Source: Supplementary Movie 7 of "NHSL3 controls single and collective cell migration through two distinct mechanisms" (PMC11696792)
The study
The authors use MCF10A cells, an untransformed human breast epithelial line, to ask whether NHSL3 and its different isoforms play a part in cell migration. They deplete or alter the protein, film the cells and track them.

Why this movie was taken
The NHSL3 gene gives several long isoforms and one short isoform, i3S. siRNAs were designed to target either group. Four labelled panels: siCTRL (control siRNA, top left), si_i3S (short isoform targeted, top right), si_long (all long isoforms targeted, bottom left), and si_i3S + si_long (both, bottom right). Dissociated single cells on fibronectin are filmed in transmitted light with a 10x objective; there is no fluorescent marker. Blue lines are the paths of tracked cells, drawn over the image. One frame every 10 min; the printed clock (h:min) runs from 00:00 to 06:20. Scale bar 40 µm.

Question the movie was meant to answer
Does depleting the short isoform, the long isoforms or both change how single cells migrate, in particular how well they keep their direction, compared with control cells?

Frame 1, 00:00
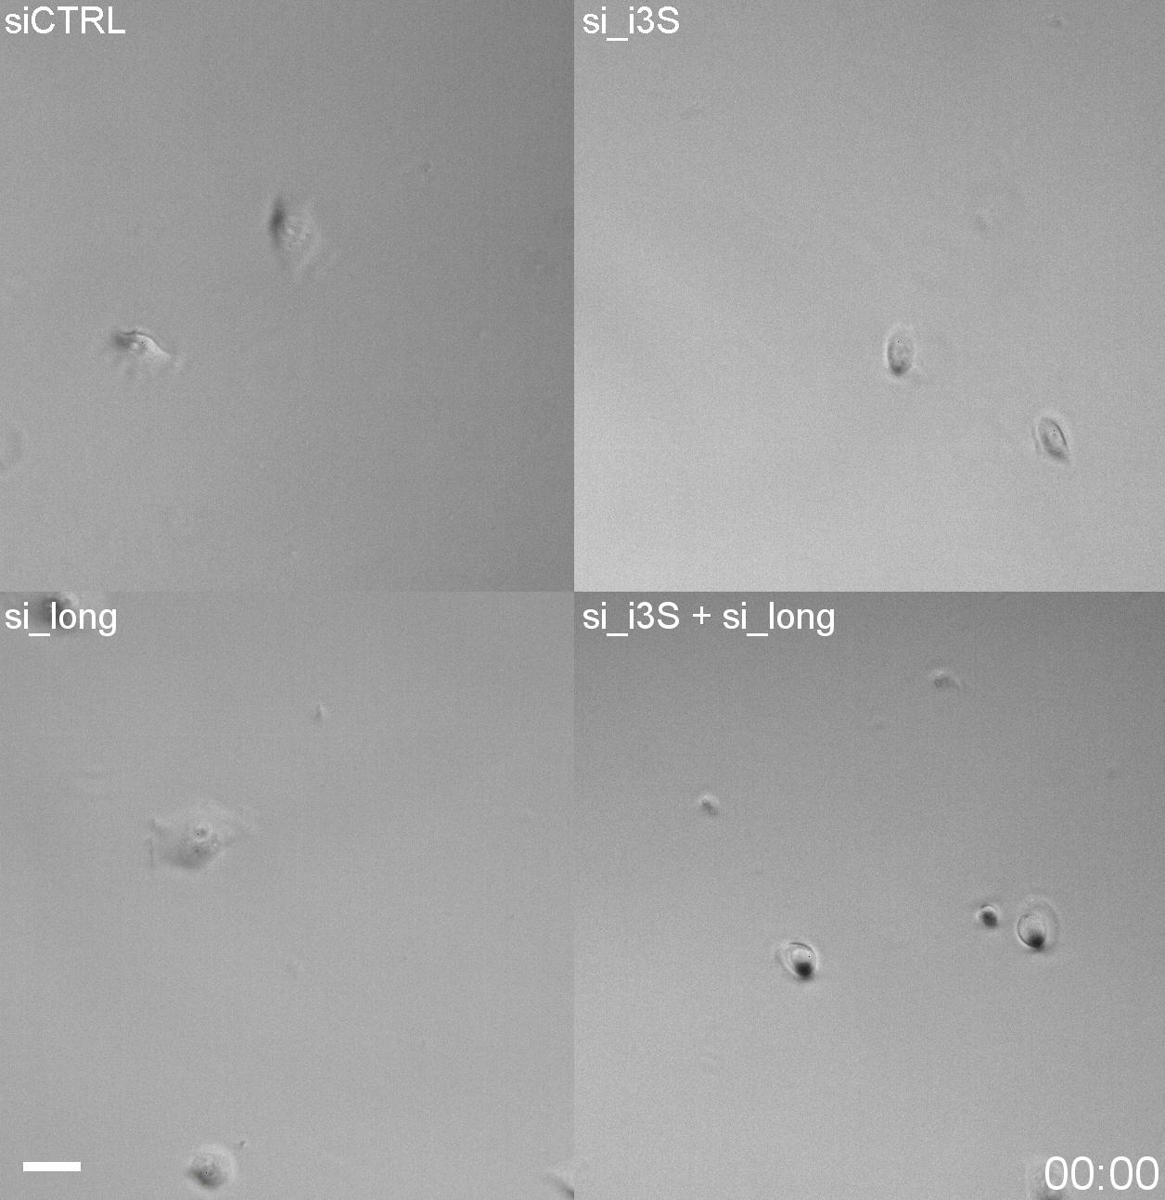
Single MCF10A breast epithelial cells sit on fibronectin, gripping it through integrins and with no neighbours to steer them. Such cells normally crawl by pushing out a flat lamellipodium, in which Rac activates the WAVE complex and WAVE drives Arp2/3 to build branched actin, while myosin pulls the rear in. Direction persists as long as that feedback keeps one protrusion dominant; when it lapses, the cell stalls or turns. In other work on NHSL3's relatives, losing NHSL1 makes single MCF10A cells keep direction better (PMC10272187), whereas losing NHS makes them keep it worse (PMC13578402), so losing the short NHSL3 isoform, the long ones or both could alter persistence in either direction.

The cells have already attached, though they have spread to different degrees. Both control cells have thin, uneven margins, suggesting polarity, and one si_long cell is broadly flattened with a ragged edge while another stays rounder. The two si_i3S cells are compact ovals, and the two larger double-depleted cells have a thin rim, perhaps an early lamella. Their dark lower edge is shared by the small round body beside one of them, so it comes largely from the illumination and does not by itself mark a thick rear. The smallest bodies there may be debris or rounded cells.

No paths exist yet, so front and rear are guesses. With so few cells per condition, these shapes cannot be read as knockdown effects, since MCF10A cells vary and spreading fluctuates.

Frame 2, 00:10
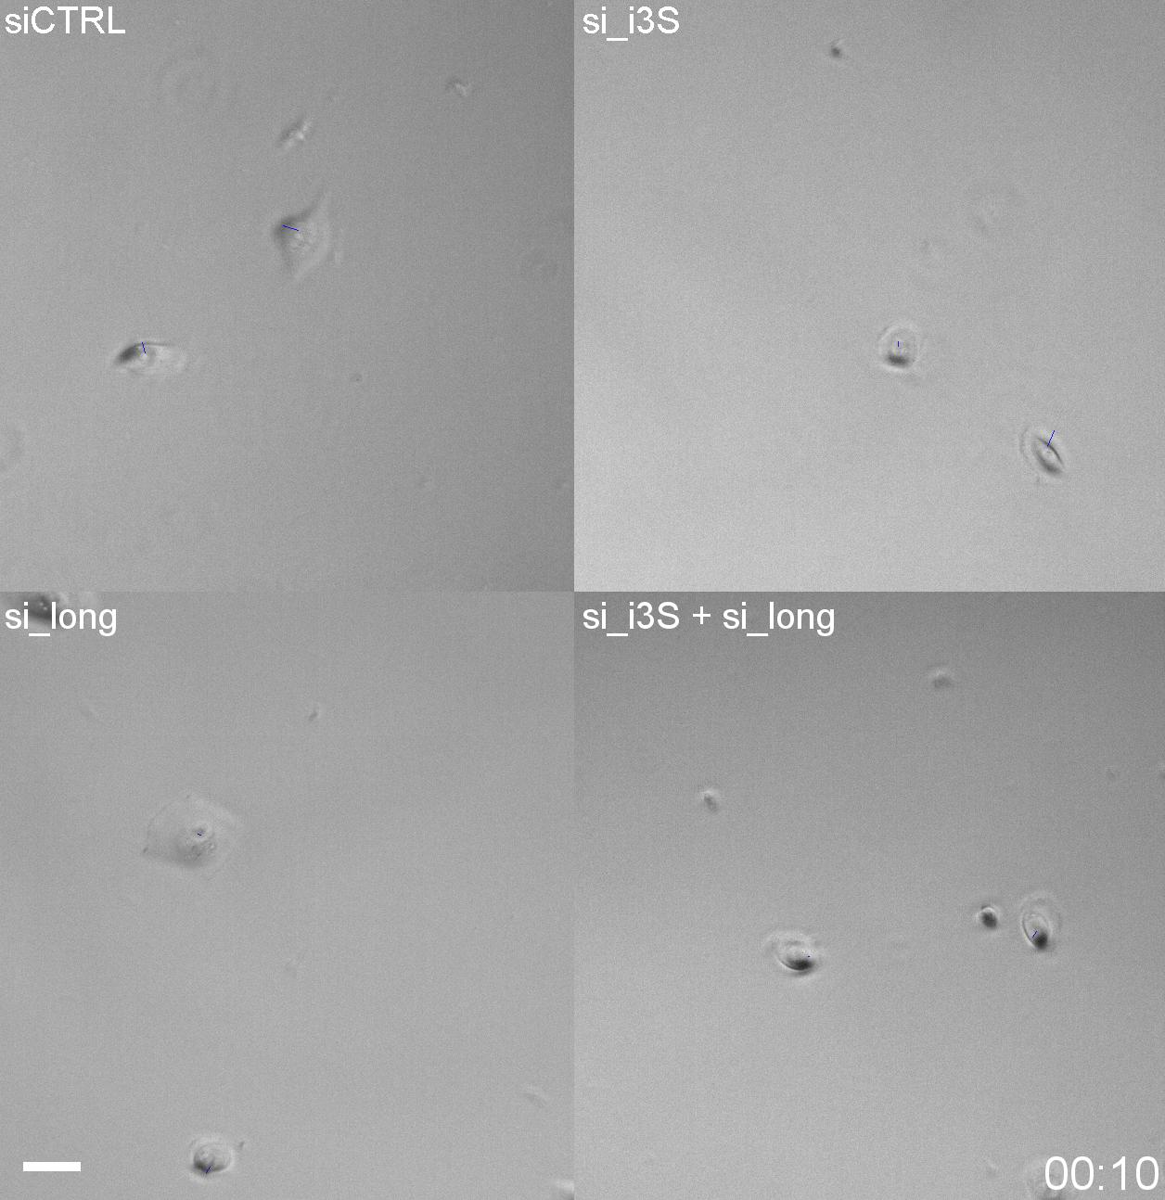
The fastest cells are already crawling, with a thin lamella leading and the rest of the cell following, probably as branched actin pushes the front and myosin draws in the rear. The upper control cell has become kite-shaped and its first track step, roughly 10 µm, points toward its broad, thin side, so the opposite corner is likely the rear; its dark tone is no evidence for that, because both control cells are shaded on the same side. The other control cell has straightened into a spindle yet stepped sideways, so its long axis does not predict its direction.

The more spindle-shaped si_i3S cell has a clearer thin rim on one flank and stepped about as far as the faster control, roughly toward that flank, so targeting i3S has not stopped this cell from moving. The flat si_long cell smoothed its ragged edge but barely shifted, probably because its protrusions are not polarised. One double-targeted cell extended its rim with little body movement, consistent with protrusion before translocation. One step gives displacement, not persistence.

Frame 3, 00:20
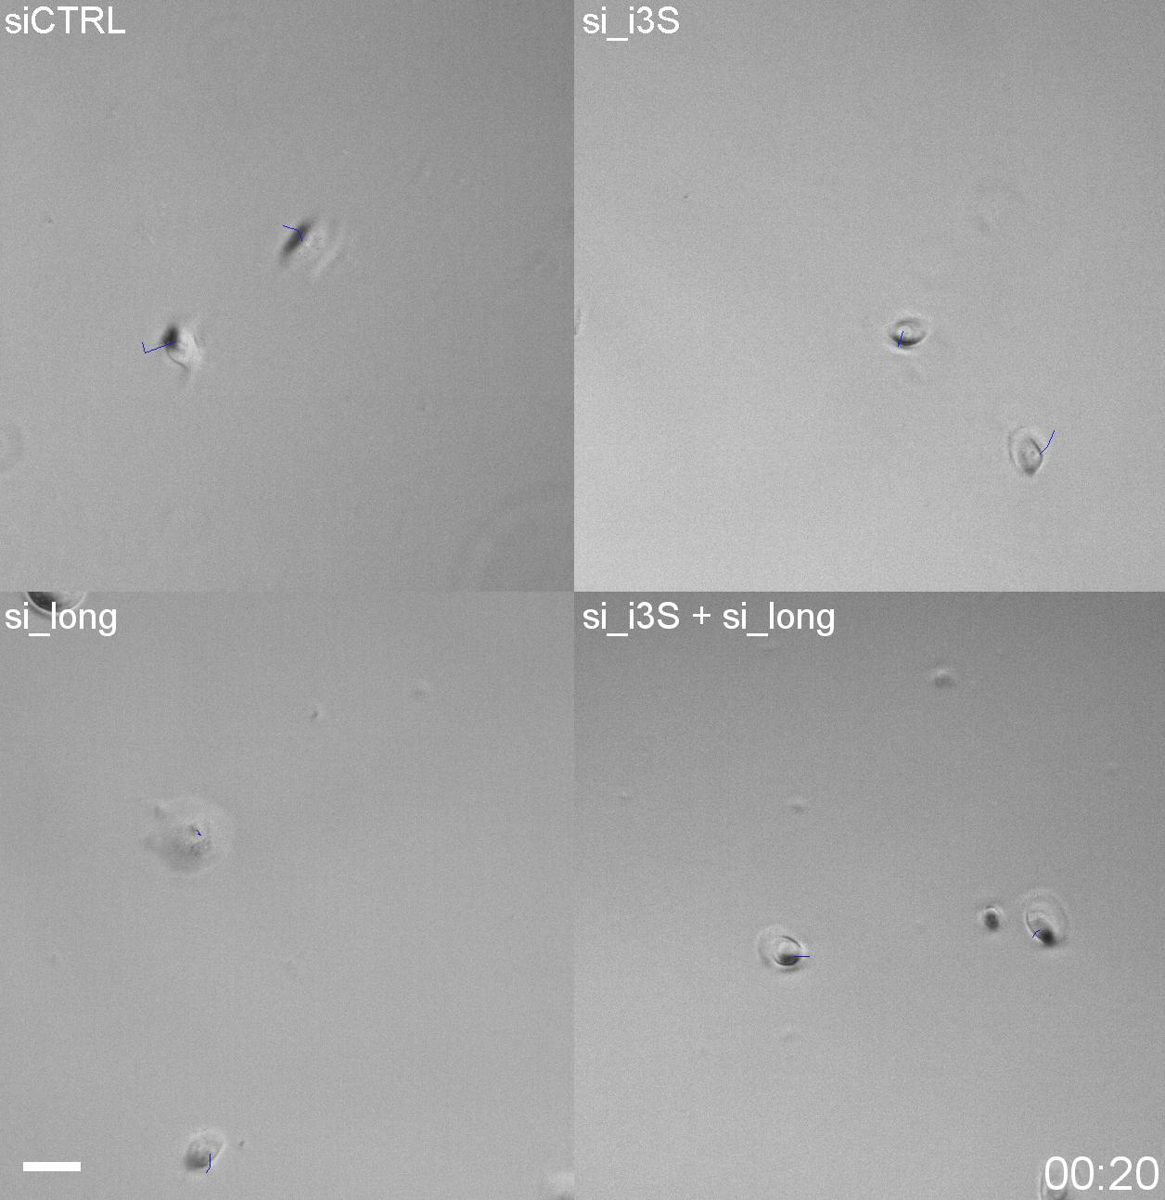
Protrusion is now being turned into body movement, as cells probably draw their rears in behind thin fronts. The lower control cell shows this best: its spindle shortens into a compact body as it moves about 20 µm, the largest step here, toward its former thin end, most likely by releasing adhesions at the thick rear. So its long axis did foretell this step, contrary to my last note. It also turned sharply between steps, as did the upper control cell, so early turning needs no NHSL3 depletion.

The left double-targeted cell advances about 15 µm toward its rim, so motility survives targeting both isoform groups. Its neighbour keeps a broad rim but barely moves, suggesting protrusion not yet coupled to rear retraction. The lower si_i3S cell continues toward its rim while its companion reverses. The flat si_long cell reshapes its margin almost in place, consistent with competing protrusions. Two steps cannot rank persistence.

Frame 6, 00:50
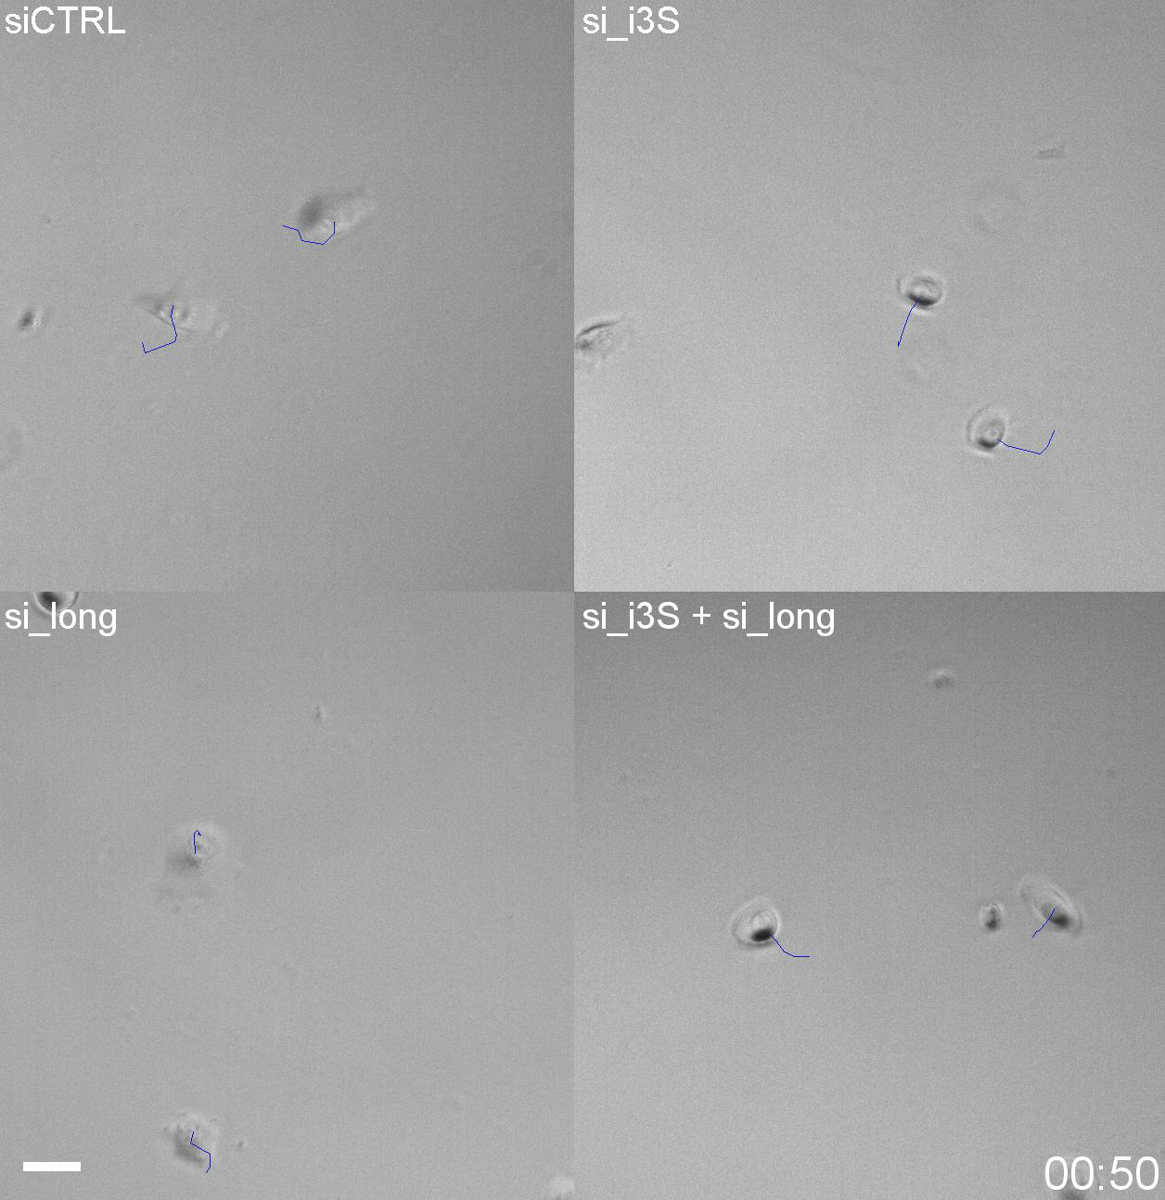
Two cells targeted for i3S now hold one front long enough to travel, probably because branched actin keeps renewing at one edge while the rear follows. The upper one, having reversed earlier, runs nearly straight for about 30 µm; the lower turns once, then also runs fairly straight. The left double-targeted cell keeps its thin rim ahead of its thick body and bends gently in its path. Its neighbour, which had stalled, now advances broadside to its elongated body, so its delay was temporary.

Control cells move comparably but keep reorienting: the upper sweeps through an arc, while the lower turns again and flattens with thin extensions on opposite sides, probably rival protrusions. The flat si_long cell finally shifts roughly 12 µm, with its thicker region moving toward one margin, suggesting late polarisation; the other si_long cell moves but zigzags.

Straighter paths after i3S targeting are suggestive only, with two cells over 50 minutes.

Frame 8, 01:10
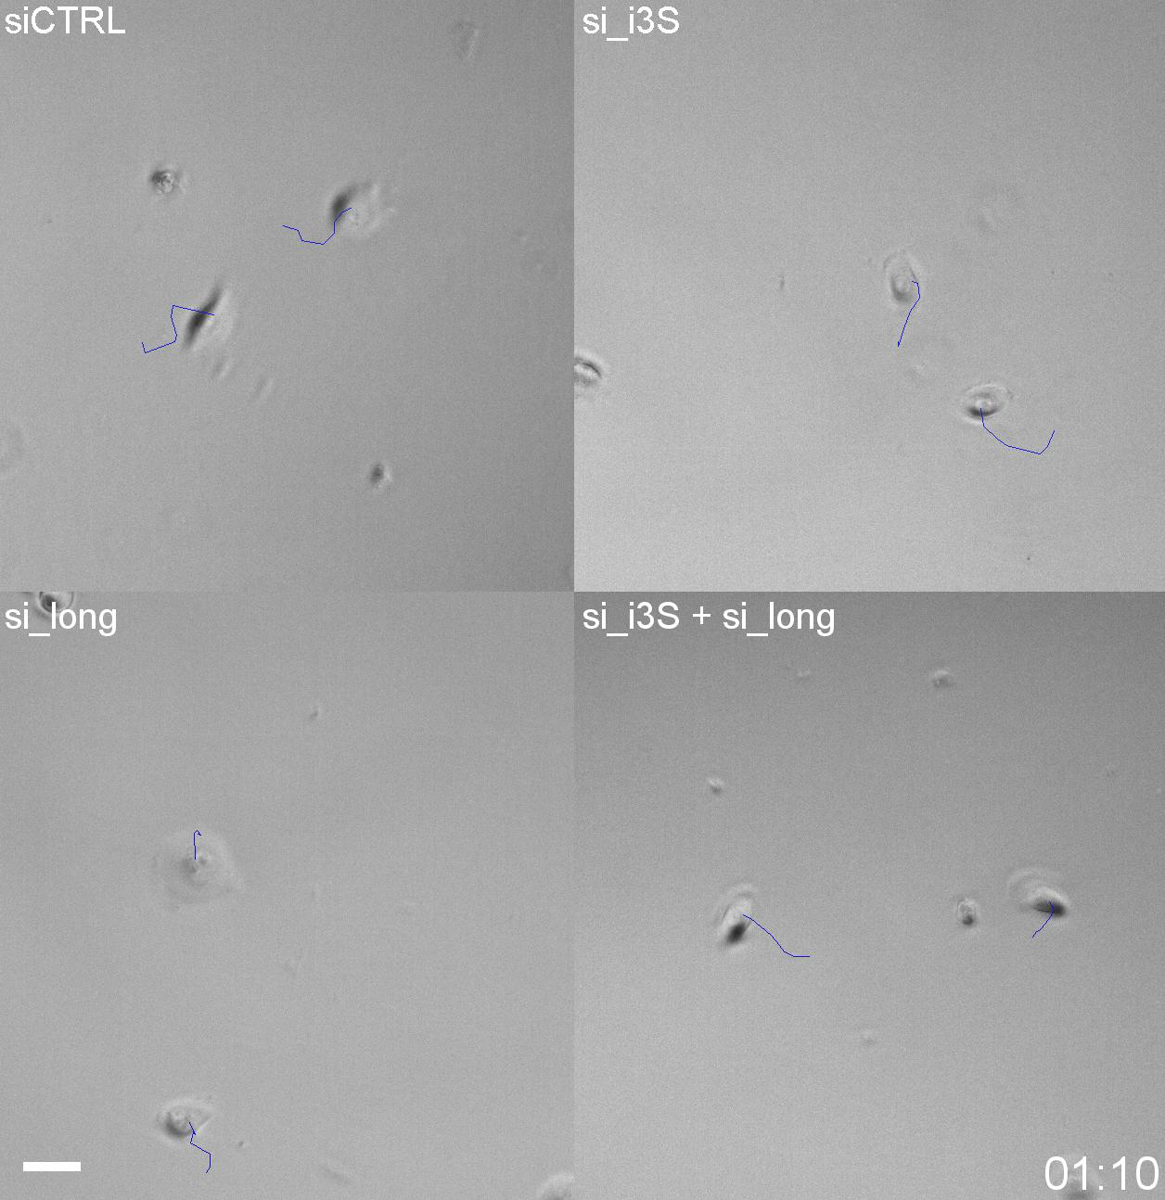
The lower control cell has settled its contest between rival protrusions, and the contest probably ended with one side letting go. Between 00:50 and 01:00 its flattened body gathers into a dense ridge and jumps about 25 µm, with a broad thin lamella ahead; it then pauses. Myosin contraction plus adhesion release at the rear would explain so abrupt a step. The upper control cell also keeps its thick rear behind a thin, uneven front and bends toward it.

The i3S-targeted cells now steer as well: the upper one slows, elongates and veers, while the lower one swings its rim and path through a smooth arc, weakening my hint of straighter paths. The left double-targeted cell advances, then slows as its lamella rotates. Its neighbour fans out a broad lamella but hardly moves, suggesting protrusion is again uncoupled from rear retraction.

The flat si_long cell has respread into a nearly symmetric disc with little displacement, so the late polarisation I suggested did not last. The other si_long cell advances only modestly.

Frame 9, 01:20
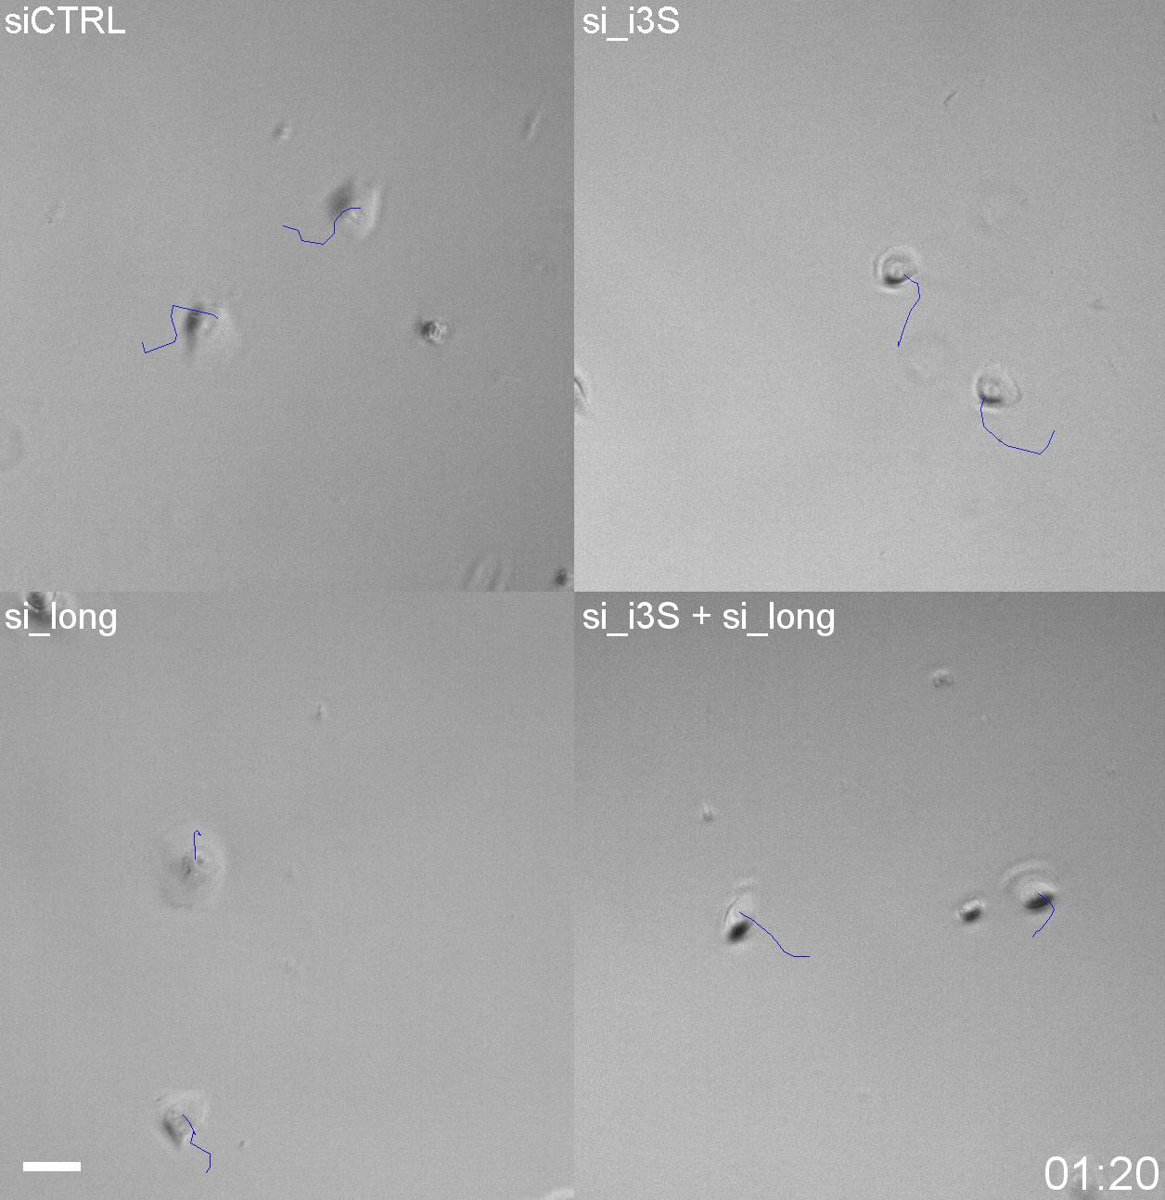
The right-hand double-targeted cell now cashes in the lamella it fanned out while stalled. Its thick body steps about 13 µm toward that fan, turning its path sharply, while the broad rim stays ahead. So the protrusion set the new direction first and the rear followed within about 10 min, probably once adhesions there let go. Its left neighbour does the reverse, barely advancing as its body condenses behind a narrower lamella.

In the control, the lower cell's long rear ridge shortens to a compact body behind a thin lamella with little travel, probably rear contraction after its jump. The upper one keeps a thin crescent front and moves about 7 µm.

Among i3S-targeted cells, the upper rounds up while still edging along its veer, and the lower continues its arc as its rim broadens sideways, a possible next turn. The flat si_long cell still remodels its margin without moving; its companion widens its front and creeps toward it.

Pausing and turning thus occur in every condition so far.

